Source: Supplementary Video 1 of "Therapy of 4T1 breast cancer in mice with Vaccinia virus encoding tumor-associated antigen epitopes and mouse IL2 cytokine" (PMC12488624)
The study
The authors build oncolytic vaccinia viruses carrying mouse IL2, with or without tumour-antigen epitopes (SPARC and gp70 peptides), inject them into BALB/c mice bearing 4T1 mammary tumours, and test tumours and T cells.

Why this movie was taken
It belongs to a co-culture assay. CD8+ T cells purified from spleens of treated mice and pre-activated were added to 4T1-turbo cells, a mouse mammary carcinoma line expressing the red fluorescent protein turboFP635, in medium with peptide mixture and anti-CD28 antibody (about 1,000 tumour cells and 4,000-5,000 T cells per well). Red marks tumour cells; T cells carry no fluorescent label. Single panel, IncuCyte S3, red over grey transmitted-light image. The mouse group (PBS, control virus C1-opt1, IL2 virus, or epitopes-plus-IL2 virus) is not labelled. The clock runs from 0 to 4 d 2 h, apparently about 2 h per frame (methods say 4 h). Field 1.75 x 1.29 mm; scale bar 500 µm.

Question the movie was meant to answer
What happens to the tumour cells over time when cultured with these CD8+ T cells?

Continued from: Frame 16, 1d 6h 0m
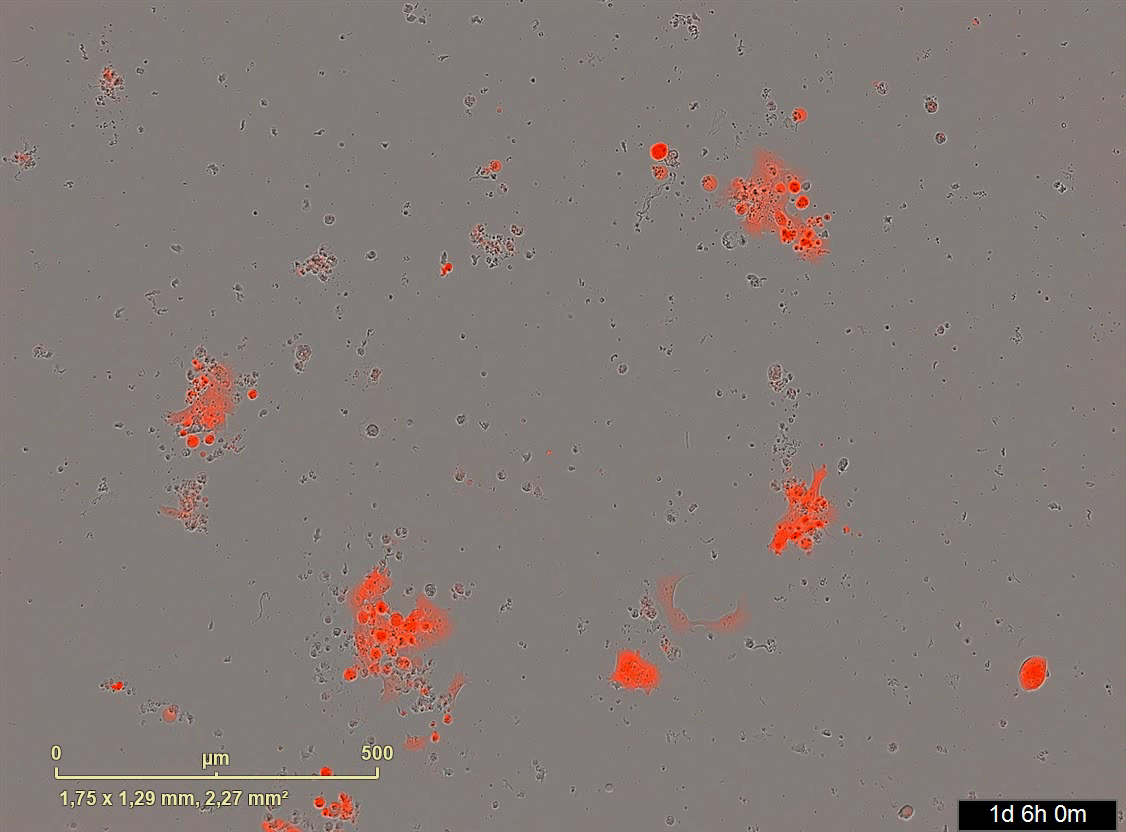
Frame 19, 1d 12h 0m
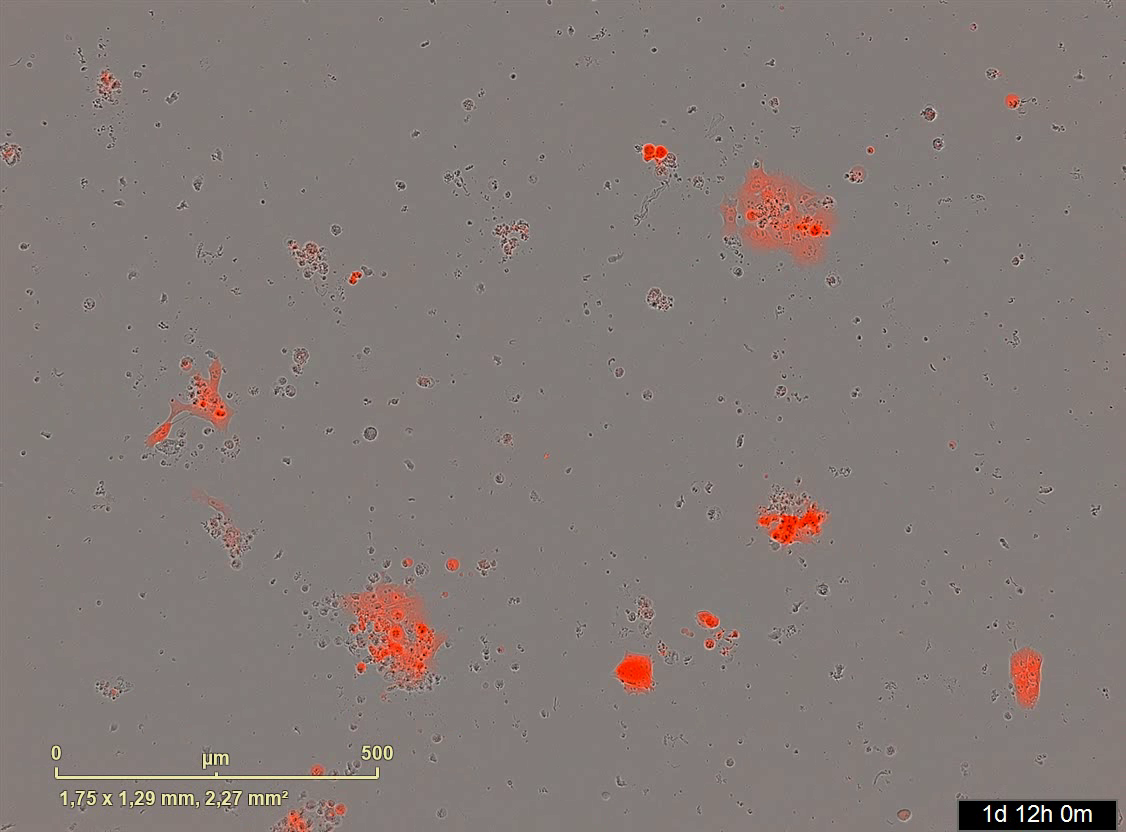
The tumour groups are diverging: some rebuild or grow while others lose cells, and total labelled area has fallen to about three-quarters of its start. In the upper island, flat cells respread by 1 d 8 h, and by 1 d 12 h a broad sheet with clear nuclei surrounds a granular, rounded core. Its earlier shrinkage was therefore largely reversible. Rounded cells shed along its right side lost turboFP635 or left the area. The right-edge colony now covers about 4,100 µm², four times its area at 0 h, with many nuclei: it is proliferating.

The group right of centre fared worse. It withdrew its arms, and its upper half is now unlabelled granular remnants beside a dense, bright residue, as expected of membrane rupture. Nearby, the thin cells regathered by 1 d 8 h, then by 1 d 12 h drew up into compact bright bodies, by rounding or collapse.

The biggest island lost its lower strands but closed into one sheet ringed by unlabelled bodies. The left-hand island thinned to branched spindles. The bright round cell near the upper island became a doublet, through division or blebbing. Patchy loss fits T-cell attack, but no killing contact is resolved.

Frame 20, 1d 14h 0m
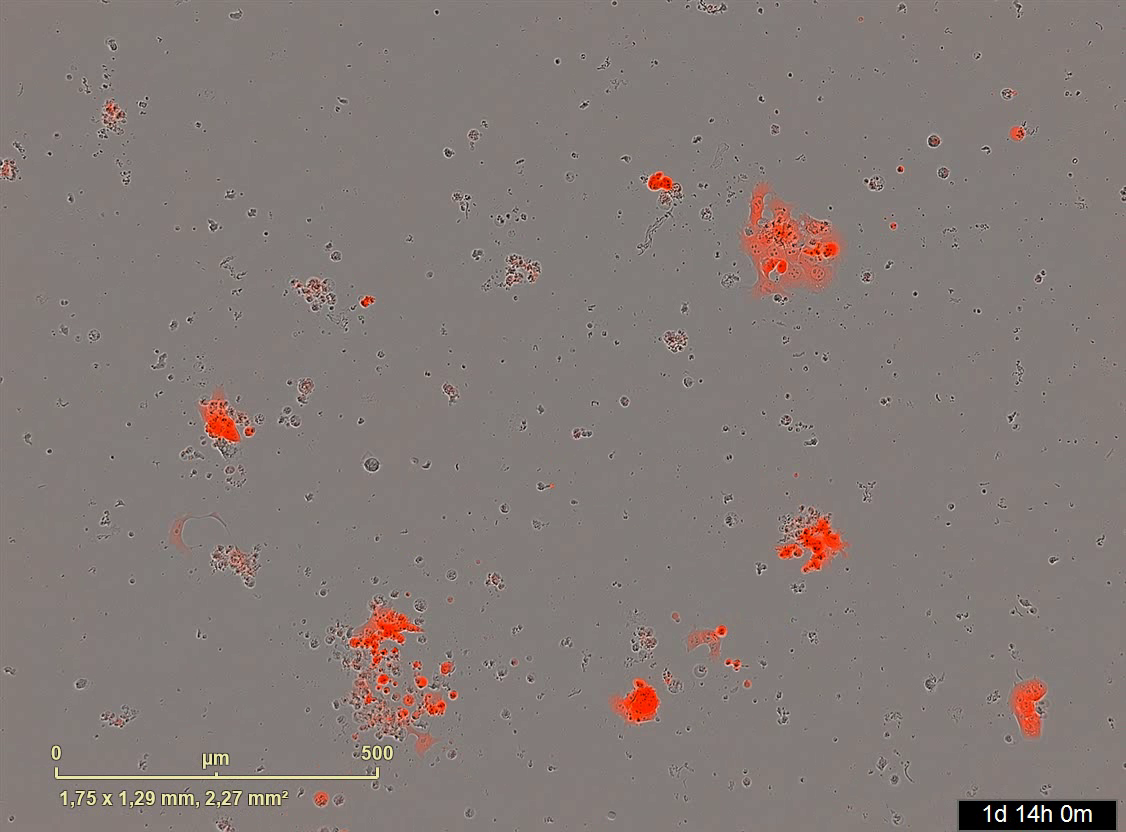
The biggest island has abruptly lost its epithelial organisation: within two hours, the sheet that had closed by 1 d 12 h broke into separate round cells and fragments, leaving one bright, contracted clump at the top. Its total turboFP635 fell only about 10% in that step, so the first event was collective loss of adhesion; most cells had not yet emptied. Many bodies among them do have little or no label, which fits blebbing and membrane rupture, while several round cells stay bright and a flat cell persists at the lower edge, so some could survive. Many cells failing together fits T-cell killing, but accumulated stress could do the same and no contact is resolved.

Elsewhere, survivors are still changing shape. The left-hand island withdrew its spindles into a compact mass, while the upper island keeps flat, nucleated cells around small new gaps. The colony near the centre extended a ruffled margin. To its upper right, the compact bodies gave way to thin, spread cells with a round body at one end, so at least some of them had only rounded up. Near the remnants below the left-hand island, a thin crescent-shaped cell has also spread.

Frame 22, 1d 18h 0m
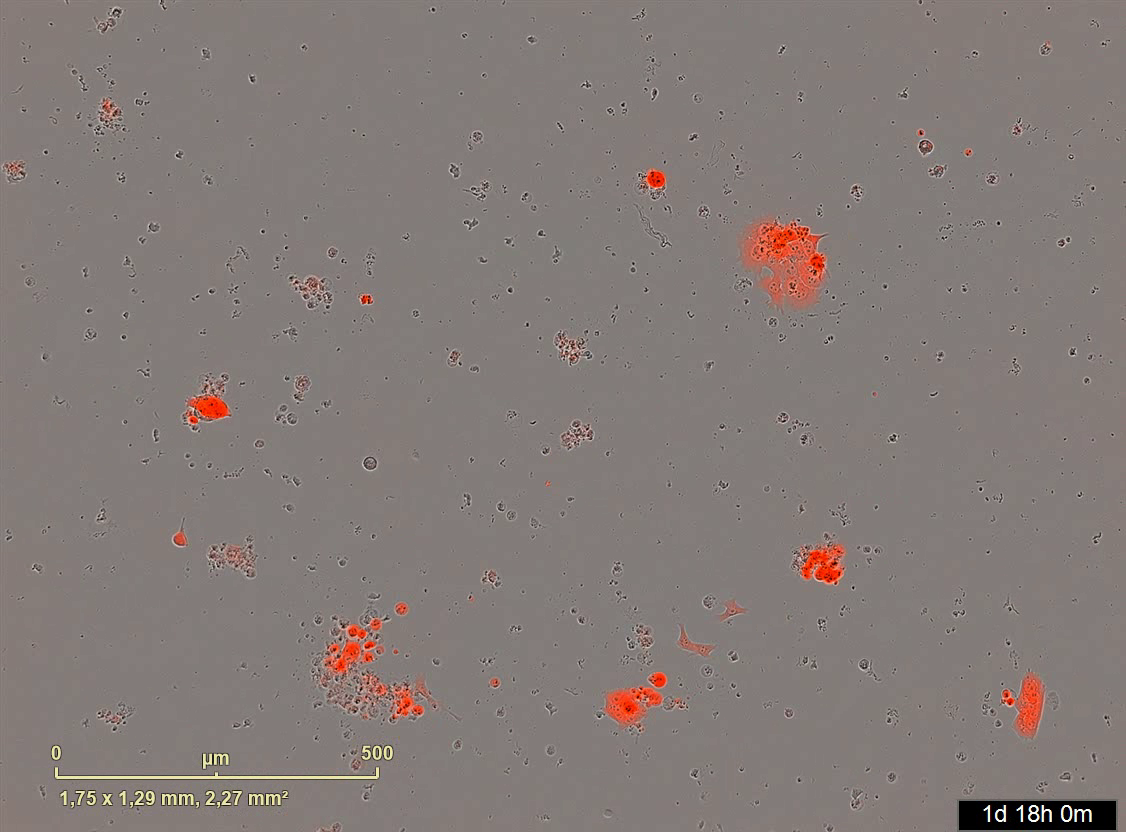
The biggest island made a brief attempt at repair that failed. By 1 d 16 h its contracted upper clump had respread into a thin apron, so those cells could still adhere after the sheet broke up. By 1 d 18 h the apron had given way to separate round cells, and much of the lower-left area is unlabelled granular remnants, as expected when membranes rupture and turboFP635 leaks out. One thin cell at the lower right still extends a long process.

Survivors elsewhere remain plastic. The upper island bunched into rounded cells at 1 d 16 h, then reflattened around its granular core. Right of centre, the thin cells separated: two stay joined and one lies apart, all spread. The doublet near the upper island is one round cell again, which weakens my division reading. The left-hand island stays compact, beside remnants.

The right-edge colony gives the closest view of a possible attack. At 1 d 16 h an unlabelled body with a rounded head and a trailing tail, the outline of a crawling lymphocyte, lies along one flank; by 1 d 18 h a blebbed, labelled pair lies just outside that flank. One frame on either side cannot exclude coincidence, and identity is unproven.

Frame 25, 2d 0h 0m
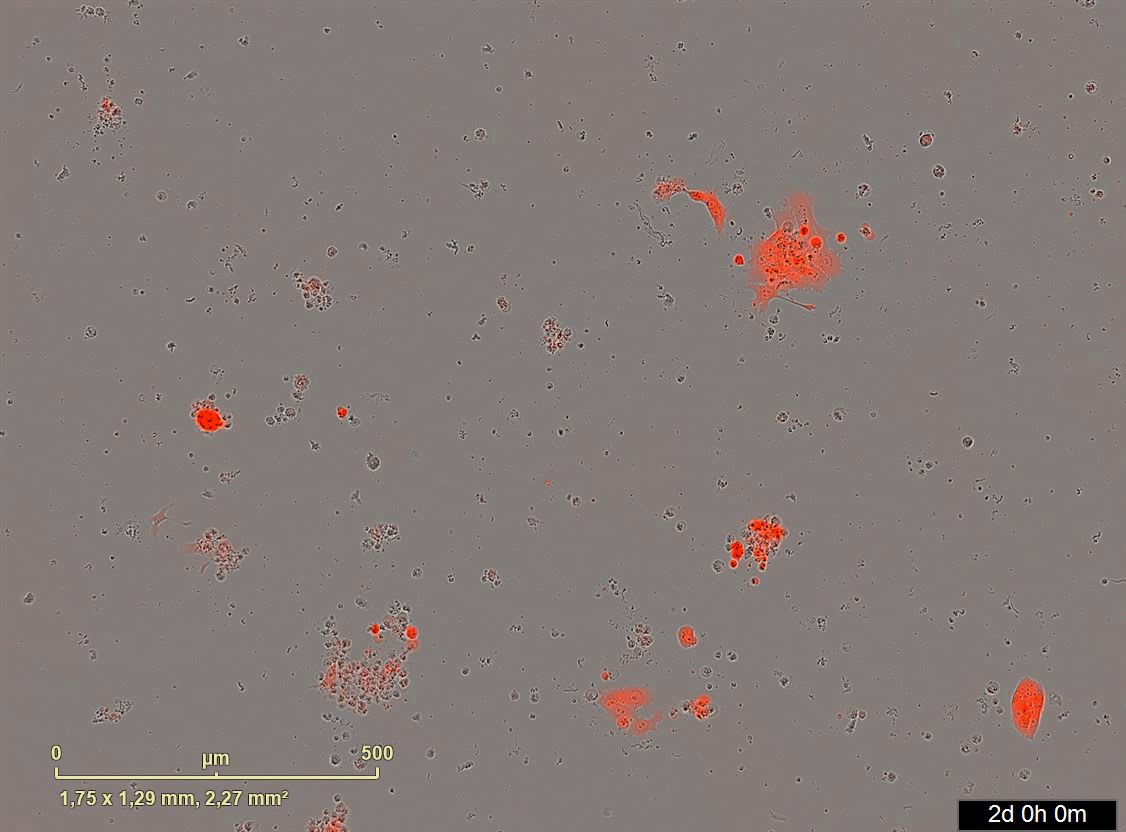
The biggest island has all but died. Its bright round cells dwindled steadily from 1 d 20 h, and by 2 d a field of granular bodies with only faint turboFP635 remains, about a tenth of the island's starting signal, plus two bright cells at the upper edge. Membrane rupture fits best, so the collapse at 1 d 14 h was largely terminal, though a few cells may have detached. Beside the right-edge colony, the extruded pair gave way to one bright sphere at 1 d 20 h, which lost most of its label by 1 d 22 h: expulsion preceded rupture by hours. The colony itself persists, packed with nuclei.

The upper island still turns over without collapsing: it sheds rounded, bright cells while flat, nucleated ones extend processes and respread. The round cell beside it spread by 1 d 20 h, and by 2 d elongated cells form an arc tethered to a granular, paler body, so rounding was again reversible. The group right of centre split by 1 d 22 h, then regathered among granules.

Survival differs sharply between islands. Local T-cell attack could explain this, but no killing contact is resolved.

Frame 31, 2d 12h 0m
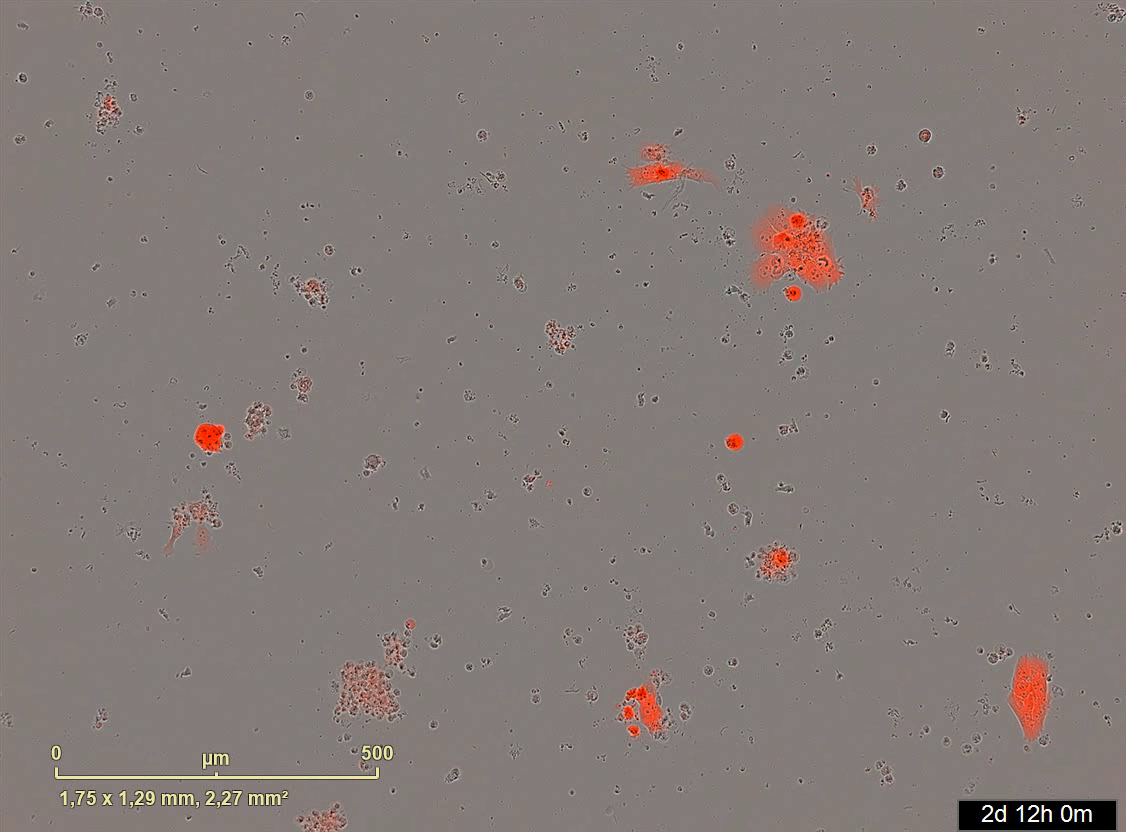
The tumour population splits into dying remnants and growing survivors, so total labelled area hardly changes between 2 d and 2 d 12 h. The right-edge colony expanded from about 3,900 to 6,600 µm², its turboFP635 rose by half and it is packed with nuclei, so it is proliferating. Beside the upper island, the arc's cells contracted at 2 d 2 h, then respread as a group of flat, nucleated cells with about a third more label. The upper island kept flat cells while rounding others at its margins.

The losers keep fading. The biggest island's last two bright cells lost their turboFP635 within about 4 h, leaving a compact, weakly fluorescent granular heap. The oval cell left of the right-edge colony split into lobes around 2 d 6 h and then faded, as expected of fragmentation and rupture. The group right of centre dwindled to a small bright core ringed by unlabelled bodies, which may be T cells or blebs; one round cell moved away from it, still labelled.

Growth in some clones beside death in others shows that the medium still supports division. Uneven T-cell attack would fit, but no killing contact is resolved.

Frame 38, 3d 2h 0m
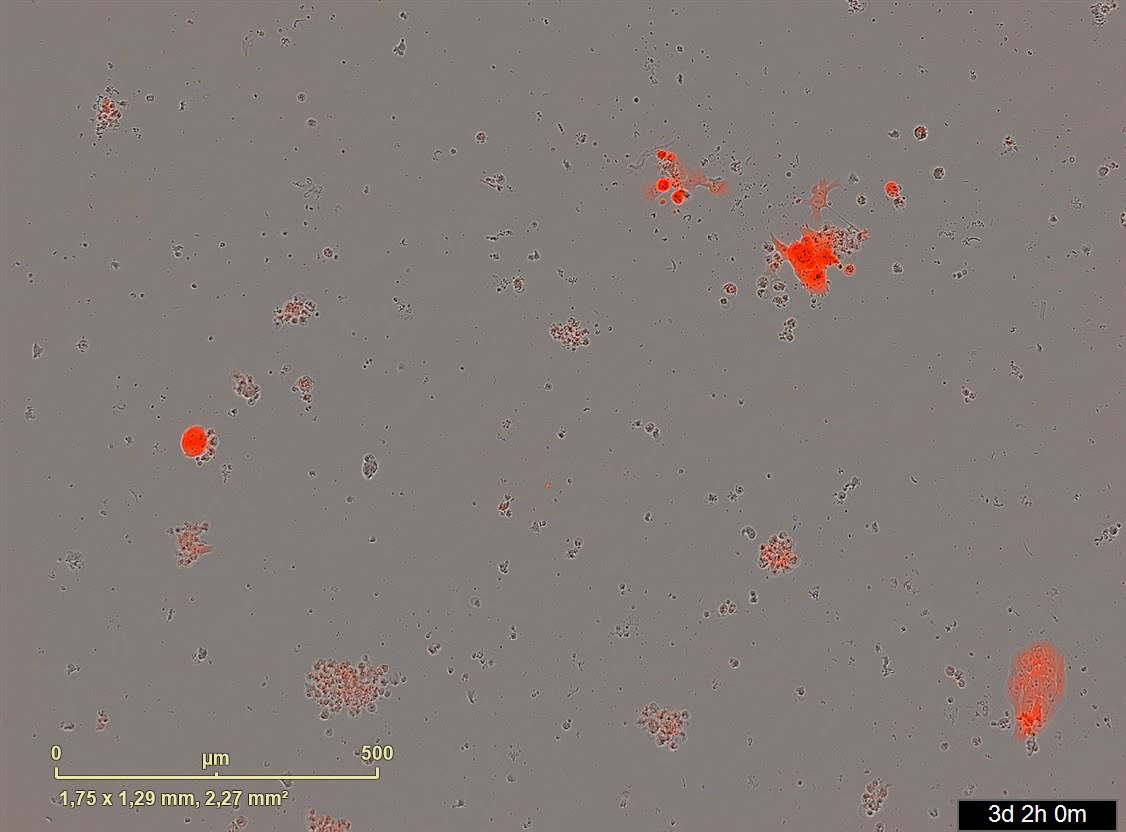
Several spread survivors are now lost, but not all. In the upper island a smooth-edged hole opened by 2 d 14 h, beside a heap of granular bodies that had lost their turboFP635. This time it was not refilled: the strand around it broke into rounded bodies by 2 d 16 h, and the sheet contracted into a compact, bright core held by pointed attachments. Most bodies shed to its left then lost turboFP635. The flat group beside it stayed spread until 2 d 20 h and became a chain of balls at 2 d 22 h, but by 3 d flat, nucleated cells had spread out beneath the remaining balls, so the rounding was only partly terminal.

The isolated round cell right of centre lost its label by 2 d 16 h, so it probably ruptured. The lower-central colony beaded first, then faded over several hours to a granular heap whose faint signal is probably residual protein.

The left-hand island remains a smooth, bright ball. The right-edge colony shed small labelled balls at 2 d 16–18 h yet grew to about 10,000 µm², a thin sheet of polygonal cells with many nuclei. Its dimming is mainly thinning, because total label rose. T-cell killing fits the losses; contact remains unresolved.

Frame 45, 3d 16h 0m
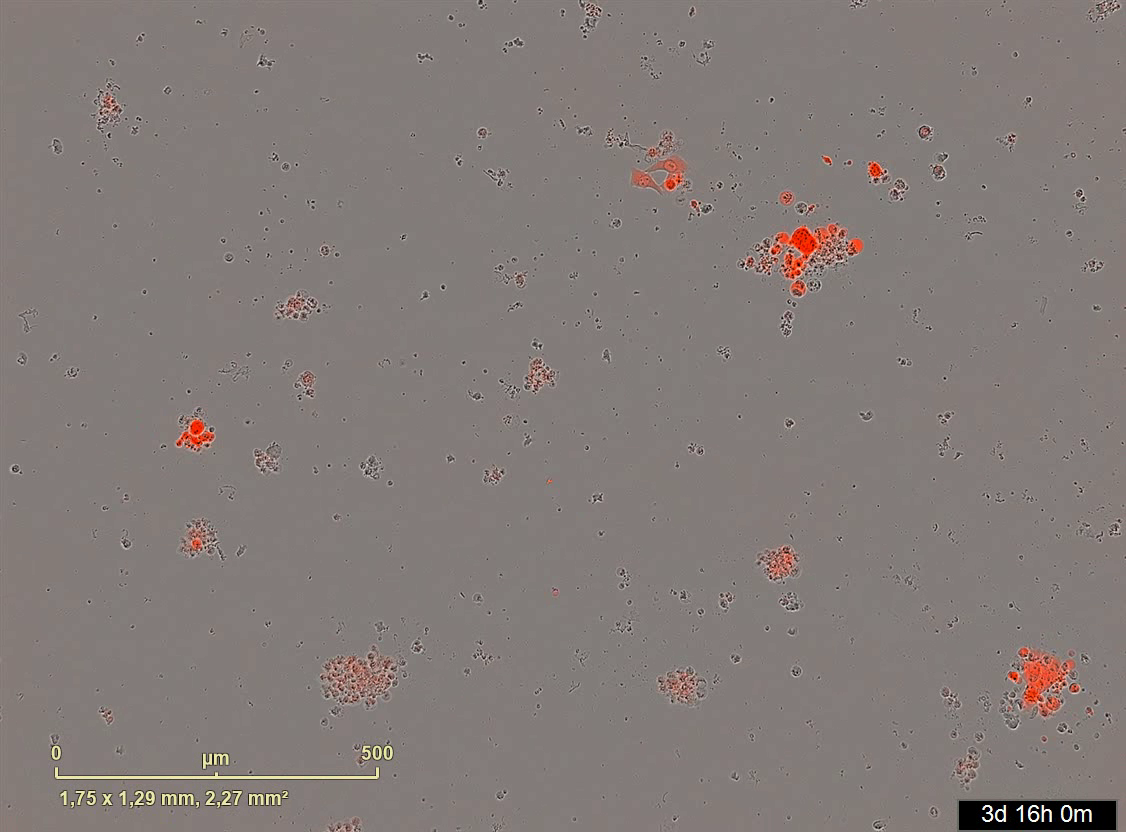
The last large survivors are now fragmenting, with three separate tumour groups breaking up at about the same time. The left-hand island held as a smooth ball until 3 d 8 h, then turned knobbly and split into a small bright core and beads. The right-edge colony stayed a broad, nucleated sheet and reached its maximum label at about 3 d 10 h, eight times its signal at 0 h; rounded cells then appeared in it, and from 3 d 14 h it contracted and shed labelled balls, losing a third of that signal by 3 d 16 h. The upper island briefly re-extended, then lost its points and became a ball among blebs and granules. Beads that keep turboFP635 suggest apoptotic fragmentation before membranes rupture, though some may be whole rounded cells.

One group still resists: beside the upper island, the balls faded or left, while the flat cells beneath them drew together with clear nuclei. The thin cells nearer the island narrowed into spindles, then largely gave way to small bright bodies.

Near-synchronous loss, after days of growth in one colony, could mean T-cell attack, accumulating cytokines or ageing medium; no contact is resolved.

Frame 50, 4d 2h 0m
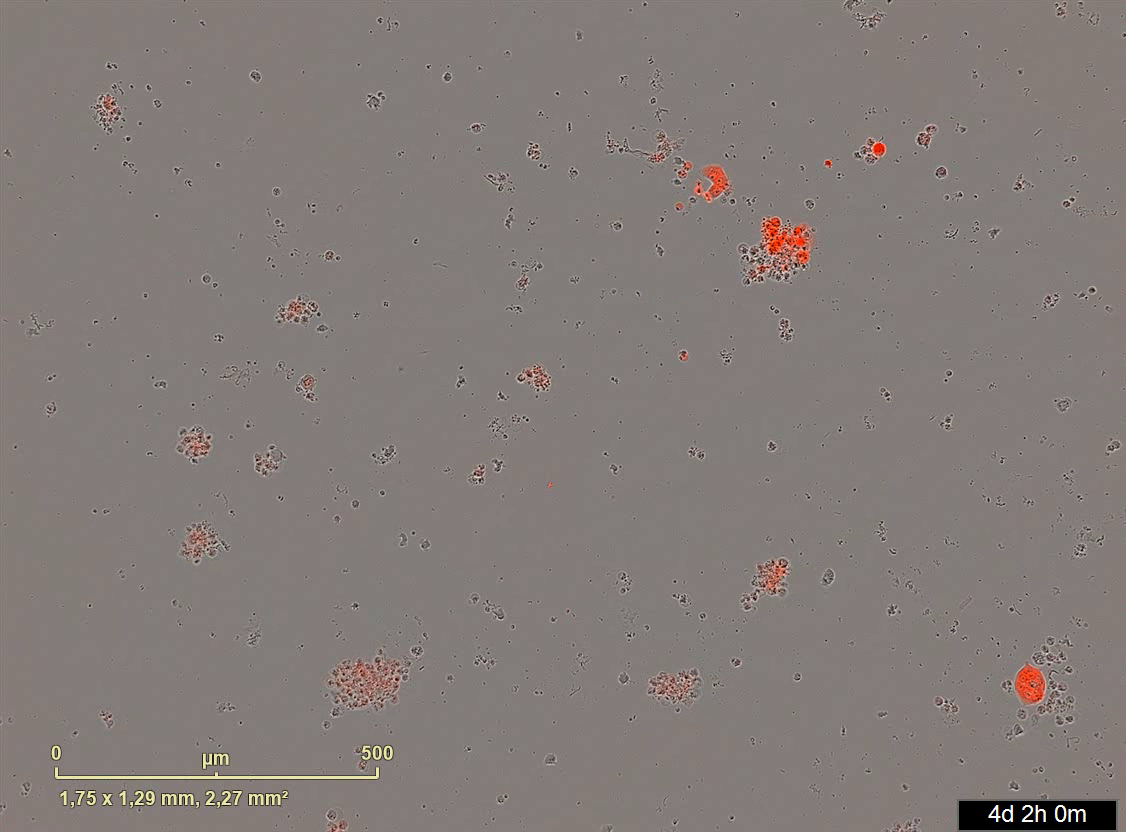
The tumour population ends at about 30% of its starting labelled area and a fifth of its signal, with its last survivors failing one by one. The left-hand island kept a bright core until 3 d 20 h, then lost most of its turboFP635 within two hours, so membrane rupture came hours after fragmentation. The upper island's ball put out points again at 3 d 20–22 h, then broke into a cluster of bright balls by 4 d 2 h, probably apoptotic. Its neighbouring flat cells merged into one sheet of several nucleated cells, contracted by 4 d and now curve around a gap beside small beads.

The right-edge colony was not wiped out. Its shed balls lost their label one after another, leaving a ring of unlabelled round bodies, while a smooth, compact remnant with several nuclei persists from 3 d 22 h, holding about a third of the colony's peak signal.

Old granular heaps barely change; this culture probably lacks phagocytes to clear them. Net loss that overtakes even a proliferating colony fits CD8+ killing, but without a T-cell-free control or resolved contacts, culture stress remains possible.

